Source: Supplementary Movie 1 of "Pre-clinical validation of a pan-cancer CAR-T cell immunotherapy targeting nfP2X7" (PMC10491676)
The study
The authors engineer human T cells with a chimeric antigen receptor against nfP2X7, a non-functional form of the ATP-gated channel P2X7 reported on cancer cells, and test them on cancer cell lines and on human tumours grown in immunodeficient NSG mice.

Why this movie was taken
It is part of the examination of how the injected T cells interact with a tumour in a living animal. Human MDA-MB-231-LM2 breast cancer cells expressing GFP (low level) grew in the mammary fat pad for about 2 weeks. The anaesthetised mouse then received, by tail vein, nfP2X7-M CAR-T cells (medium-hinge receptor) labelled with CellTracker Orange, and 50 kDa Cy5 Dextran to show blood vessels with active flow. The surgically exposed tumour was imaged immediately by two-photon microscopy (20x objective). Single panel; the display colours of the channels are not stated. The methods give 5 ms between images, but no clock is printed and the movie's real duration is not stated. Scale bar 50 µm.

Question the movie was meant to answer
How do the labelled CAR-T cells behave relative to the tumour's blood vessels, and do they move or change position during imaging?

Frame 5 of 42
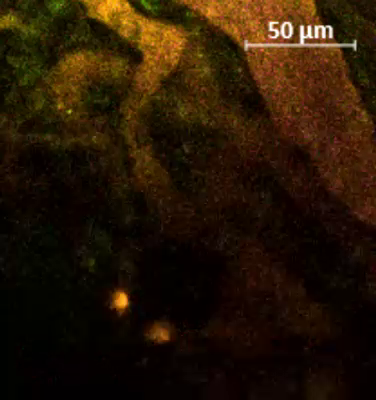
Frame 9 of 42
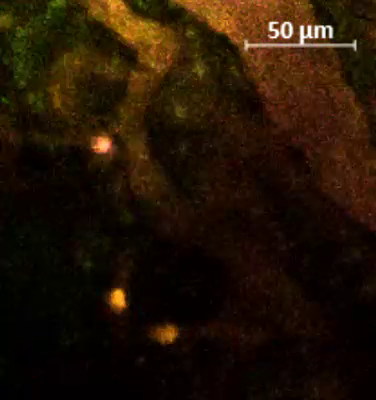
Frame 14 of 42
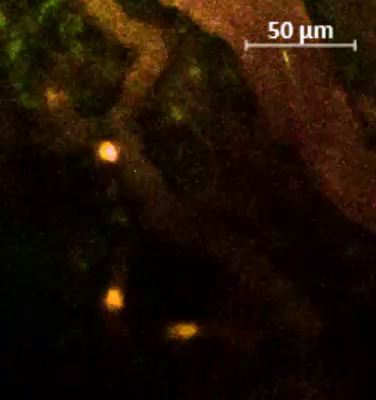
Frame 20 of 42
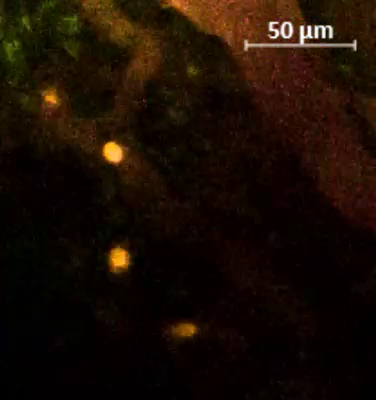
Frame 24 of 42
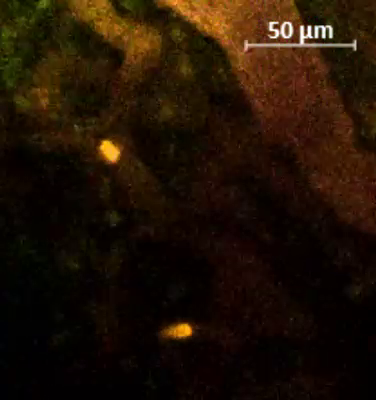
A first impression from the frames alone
The only cell seen to arrest out of flow carries an extra signal, which fades while it is held. Seen: on arrival (frames 9–12) this cell has a channel mix clearly different from both resident cells and nearer that of the large dextran-filled vessel. In frames 13–15 the extra signal shrinks to the cell's centre and downstream side, and by frames 16–20 the cell matches the residents and is very bright. A later cell at nearly the same place (frame 36) never shows the extra signal, so position in the field is not the cause. The notes use the mix only to judge identity. Inference: the cell may have arrived with dextran on or in it (leaky membrane, or a cap of plasma, platelets or debris), and that altered surface could be why it stuck when two later cells did not. The extra signal may then have washed off or bleached. Two overlapping bodies sliding apart, a change in focal depth or detector saturation could also explain it.

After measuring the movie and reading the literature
A captured cell starts pink, then turns orange
One of six labelled cells in this tumour movie arrived with an extra blue-pink signal that faded for good while it was held, but the movie cannot show what the signal was and gives no sign that it made the cell stick.

What cannot be tested comes first: this is a compressed colour display with unknown channel assignments, so neither the emitter nor any effect on adhesion can be established.

A labelled T cell enters at frame 9, settles at the lower edge of the dextran loop and stays until frame 27. It arrives pink. This is true of 1 of 6 distinguishable labelled cells: its blue-to-red ratio in unsaturated pixels is 0.32-0.33, against 0.07-0.17 in the other five. Residents do not change at those frames, so a global display shift or clipping alone cannot explain it. One further body, streaking through the large vessel at frame 6, is intermediate at 0.26-0.28 and did not stop in view.

The described sequence needs correcting. While pink turns to orange, blue is flat or rising; the orange-associated green grows by half. At the same time the whole field changes: tissue similarity to frames 9-11 drops from 0.99 to 0.84, the large vessel dims from 61 to 36, and both largely recover by frames 25-27. A second spot in the loop brightens and dims too. I infer that a focus excursion produced much of the hue switch. It cannot be everything: when the field returns, the cell stays orange. Blue has meanwhile decayed with a half-life near seven frames, and it was still well above the residents at frame 20. Bleaching or washout would do this, but neither is demonstrated.

Dextran was injected with the cells and remains possible. Against it, the large vessel's displayed colour contains too little blue to account for the cell. Autofluorescence is another candidate, since Movie 2 includes separate blue fibres. In Movie 2, neither of two adherent cells has a pink rim, although the brightest has a blue core that declines, so spill from bright cells may contribute to the later fade. No second body is seen separating.

The proposed link to arrest has no support. Three cells are held without a pink rim, though none was watched arriving from flow with certainty, and the pink cell itself leaves at frame 28. One pink cell gives no association.

The paper shows this cell as firmly adhered in Fig. 5b, already orange, and mentions neither its colour nor its release. The nearest known result opened is two-photon bleaching and photoconversion of cyanine dyes, in which Cy5 only bleached. What remains is a single optical curiosity, most likely focus plus a fading extra emission. Raw channels and a viability dye would settle it.

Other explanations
1. Dextran in or on the cell (leaky membrane, plasma cap), about 25%. For: the arrival rim is redder as well as bluer; cells and dextran were co-injected; the loss is irreversible. Against: the large vessel's displayed B/R is only 0.12-0.15, and late-cell orange plus vessel colour leaves 14-19 blue units unexplained at frames 9-12; resident cells leave -6 to 0. The orange reference came from frames 28, 29, 35 and 36, so the small residuals there are circular. Not excluded: display curve and chroma compression are unknown.
2. Saturation or bleed-through from a very bright cell, about 12%. For: Movie 2's brightest cell has a declining blue core, and the frame 6 body is bluest in clipped pixels (0.62 against 0.26-0.28). May contribute to frames 14-27. Against for frames 9-12: the cell is dimmer in green yet bluer at matched unsaturated red.
3. Two overlapping bodies (platelets, debris) separating, about 10%. For: ragged outline in frames 9-12, blue offset about 1 px. Against: centroids do not move apart progressively and no second body leaves.
4. Altered surface caused the arrest, about 3%: 1 pink arrested cell; A, B and D are held without a pink rim; the partly blue frame 6 body passes; C itself detaches.

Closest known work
Nearest for the fading: PMC4814926 (passages opened). Same: at 810 nm two-photon excitation, cyanine dyes bleach, and some turn to blue-shifted products that bleach in turn. Differs: dyes in solution, and Cy5 was only bleached, which argues against Cy5 turning blue here.
PMC10491676 (source; passages and Fig. 5b opened): same cell shown adherent; colour change and release not described.
PMC11543600 (passage opened): photoblueing artefacts; differs: confocal/STED.
PMC8093439 (passages opened): NAD(P)H autofluorescence in vivo at 750 nm, detected at 466/40 nm; supports only that cells can emit blue under such light; macrophages, not labelled T cells.
PMC4859536 (passages opened): wall-bound platelets capture neutrophils and monocytes; differs: little on T cells, no such label here.
PMC5387098 (passages opened): T cells and dextran by two-photon at 780 nm; no dextran-positive arresting cell in the passages read.
Left as new: only the description of one pink-arriving cell, mechanism unknown.

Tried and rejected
Display shift: rejected, residents constant. Clipping as sole cause of frames 9-12: rejected. Focus as sole cause: counter-evidence, colour does not return with the field. Dextran mixing: poor fit, not excluded. Noise covariance for display colours: uninformative. Transient listing: noisy and truncated. First track of D missed the spot, redone. Blue scan in a check crashed, redone in a check. Frames 1-4 are near-duplicates before a jump at frame 5, ahead of the event. Frame interval unknown, so no rates in seconds. The 'artefact' label refers to the hue switch and fade; the extra emission on arrival is real in the pixels and unidentified.

